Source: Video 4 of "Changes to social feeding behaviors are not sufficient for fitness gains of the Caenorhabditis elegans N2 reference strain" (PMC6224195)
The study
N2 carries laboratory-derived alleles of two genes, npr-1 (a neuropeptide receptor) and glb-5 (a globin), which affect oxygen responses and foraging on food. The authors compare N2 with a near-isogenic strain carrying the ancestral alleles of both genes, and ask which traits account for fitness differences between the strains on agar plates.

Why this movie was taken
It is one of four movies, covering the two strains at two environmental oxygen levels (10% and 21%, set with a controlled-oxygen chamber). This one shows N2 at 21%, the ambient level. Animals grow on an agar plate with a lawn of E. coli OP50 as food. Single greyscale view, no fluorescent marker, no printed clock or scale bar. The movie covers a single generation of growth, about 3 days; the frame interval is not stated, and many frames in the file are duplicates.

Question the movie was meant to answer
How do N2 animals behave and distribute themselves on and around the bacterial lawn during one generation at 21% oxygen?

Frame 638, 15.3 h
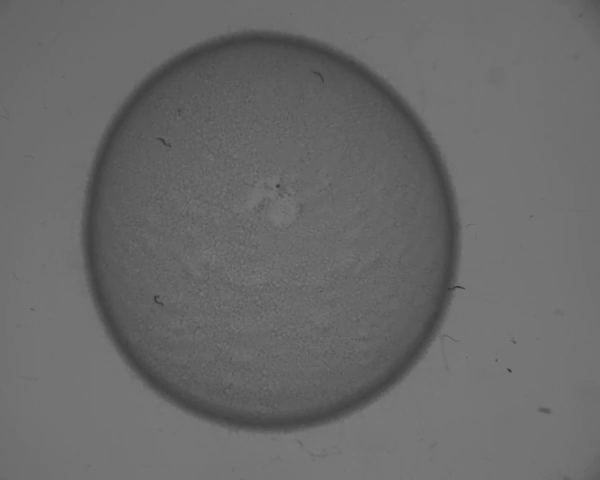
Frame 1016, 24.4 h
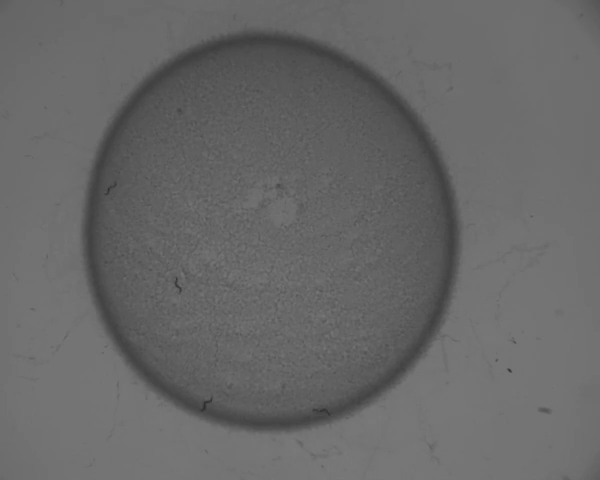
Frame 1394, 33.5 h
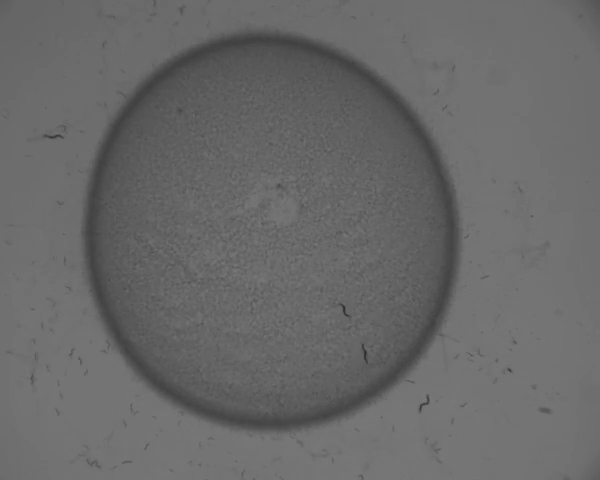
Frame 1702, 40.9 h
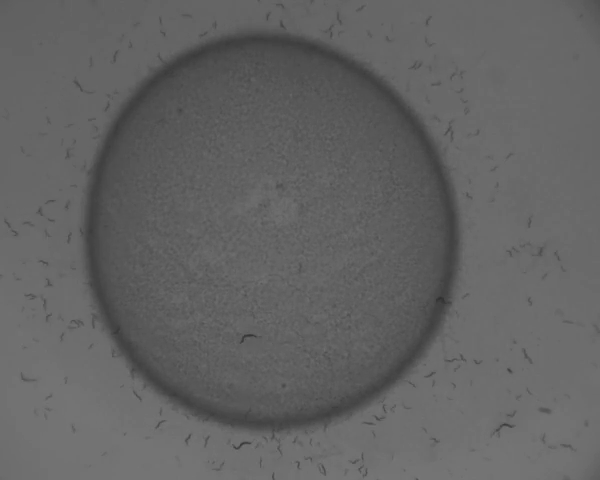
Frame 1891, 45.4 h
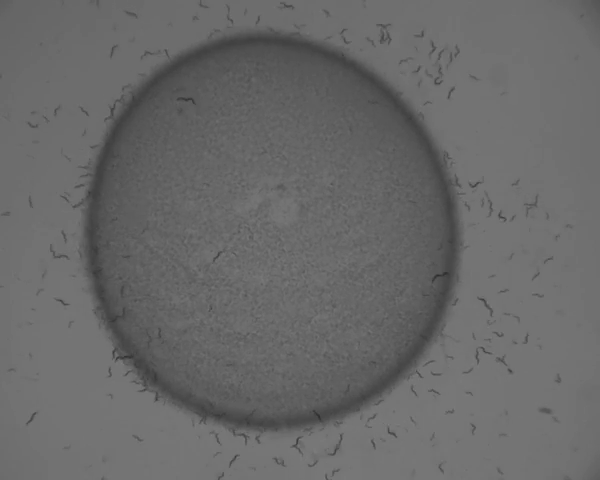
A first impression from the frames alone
Founders may seed bacterial trails that feed their larvae; larvae move to the lawn as the trails fade. Seen: fixed branching lines appear on the agar from about 17 h and strengthen by 24 h; larvae appear on the same agar from 27-29 h and lengthen there from about a third to half of adult length; larvae gather loosely around the right smudge at 37-41 h; lines and smudge are hard to see by about 43-47 h, when larvae gather at the lawn edge and enter. Established: worms can carry live bacteria away from a lawn. Inference: parents may provision larvae with satellite food, and its exhaustion may trigger entry into the main lawn. The timing is only correlated, and larger bodies or better visibility could explain entry.

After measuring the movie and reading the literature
Trails outside the lawn vanish among young worms
Faint branching lines on bare agar beside the food patch darken for about a day and then vanish while young worms crowd them, whereas on one plate of a related strain whose young stay on the patch the lines keep darkening, which suggests, but does not prove, that young worms eat bacteria growing there.

What these movies cannot test comes first: whether larvae eat the trails, whether parents benefit them by seeding trails, and whether running out of trail sends larvae to the lawn. There is no bacterial marker and one plate per condition, and the one available dose test, larval visits against time of trail loss, was not significant.

The sighting itself holds. Four N2 adults live mostly on the lawn, and many of their young are first seen beside it. Once moving worms are removed by temporal medians, fixed branching lines appear around the whole lawn, darken to a peak at 28 h and are gone by about 42-45 h. Choosing trails only on their growth, 11 of 12 had lost over half their darkness by 42 h and all 12 by 48 h. Off-lawn objects rise from 2 at 22 h to 156 at 43 h, and their median length goes from about a quarter to two thirds of an adult's by 48 h. They lie on trails 2.75 times more than chance at 27-30 h. That excess shrinks to about 1.5 but outlasts the trails by some hours, so food cannot be its only cause; larvae may simply have hatched there.

The most useful comparison is video 2, ancestral alleles at the same oxygen. Its larvae line the lawn border, with a median of none outside until 43 h. Trails form, yet 0 of 7 had faded by 48 h. In video 1, the ancestral strain at 10% oxygen, larvae are outside and 6 of 8 regions fade, but that mask is no cleaner than noise. Trails thus vanish where larvae are, and grazing of live bacteria is the likeliest reason. Strain and plate differ too, so this is inference.

Seeding by founders is uncertain. Adults were off the lawn in 22 detections over 151 early frames in video 4 and only 3 over 173 in video 2, and sightings seldom fall on trails. Plating or unseen hatchlings could have done it. The trigger idea fares worse: video 2 animals gather at the edge while trails still grow, and in video 1 interior animals increase before trails are gone. In video 4 the order fits, on one plate.

The passages and Figures 2, 3 and 6 I examined do not mention trails. N2's advantage persists on uniform lawns and UV-killed food, so trails are not needed for it. Worms spreading bacteria to offspring is known. What remains is a time course and a two-plate contrast. Replicated plates with fluorescent OP50, with and without larvae, would decide.

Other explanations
1. Trails merely lose visibility (drying, focus, light): ~10%. Against: background steady, permanent debris stays visible, video 2 trails persist. 2. Trails are eggs or resting larvae: ~5%; fixed for hours and present before larvae are detected, though small L1s may be missed. 3. Seeding at plating or by undetected L1s rather than founders: ~45%. For: only 22 adult detections off the lawn in 151 frames before 22 h in video 4, 3 in 173 in video 2 where trails still form; adult sightings mostly do not lie on the trails; most trails pass threshold in a shared 15-20 h window. Against: sampling every sixth frame misses excursions. 4. Larvae are on trails because they hatched there: ~40%; hatching was not seen. The later smudge gathering favours dwelling or attraction; persistence of enrichment after trails vanish, to 48-51 h, speaks against a purely food-driven excess. 5. Smearing by crawling larvae, not eating: ~25%. 6. Entry set by age, size or lawn state: ~75%. Video 2 edge numbers half-rise at 37 h while trails still grow; video 1 interior objects number 11 at 29 h and 33 at 35 h before trails are gone. Better detection of larger bodies inside the lawn also contributes. For exhaustion: video 4 edge half-rise (43.6 h) just follows loss, one plate.

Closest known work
PMC4136108 (opened, passages) is nearest: worms shed live bacteria, and offspring acquire bacteria from mothers through the environment, in N2 and gregarious CB4856. Same: maternal spread of live bacteria to young. Differs: pathogens and colonisation counts, with no growing trails that disappear under larvae. PMC5579267 (opened, passages): L1 larvae raise adult food-leaving, larvae themselves do not leave; no satellite food, and here larvae are off the lawn. PMC10809635 (opened, keyword search only, no match). PMC3937155, PMC6522220 (abstract openings only). From memory, not found in searches 11, 16, 20, 38, 42: a 2017 report on bacterial 'farming' by C. elegans, comparing dispersing and social strains; a lead that may cover most of the idea. What is left as new: only the time course of trail growth and loss, and its contrast between one N2 and one ancestral-allele plate.

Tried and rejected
Drift or light as cause of loss: rejected. Slow larvae contaminating the mask: repeated with a 21-24 h growth-only mask, fading and enrichment kept. Video 1 mask picked on fading: redone on growth only, fading kept in 6 of 8 but the mask fails its noise control. Against or inconclusive: visits versus loss not significant; enrichment outlasts trails; adult excursions not matched to trails; trails form with almost no adult sightings in video 2. Opposite-sign regions show the wide masks contain noise. A check returned nothing and was redone. Video 3 not measurable because of glare.

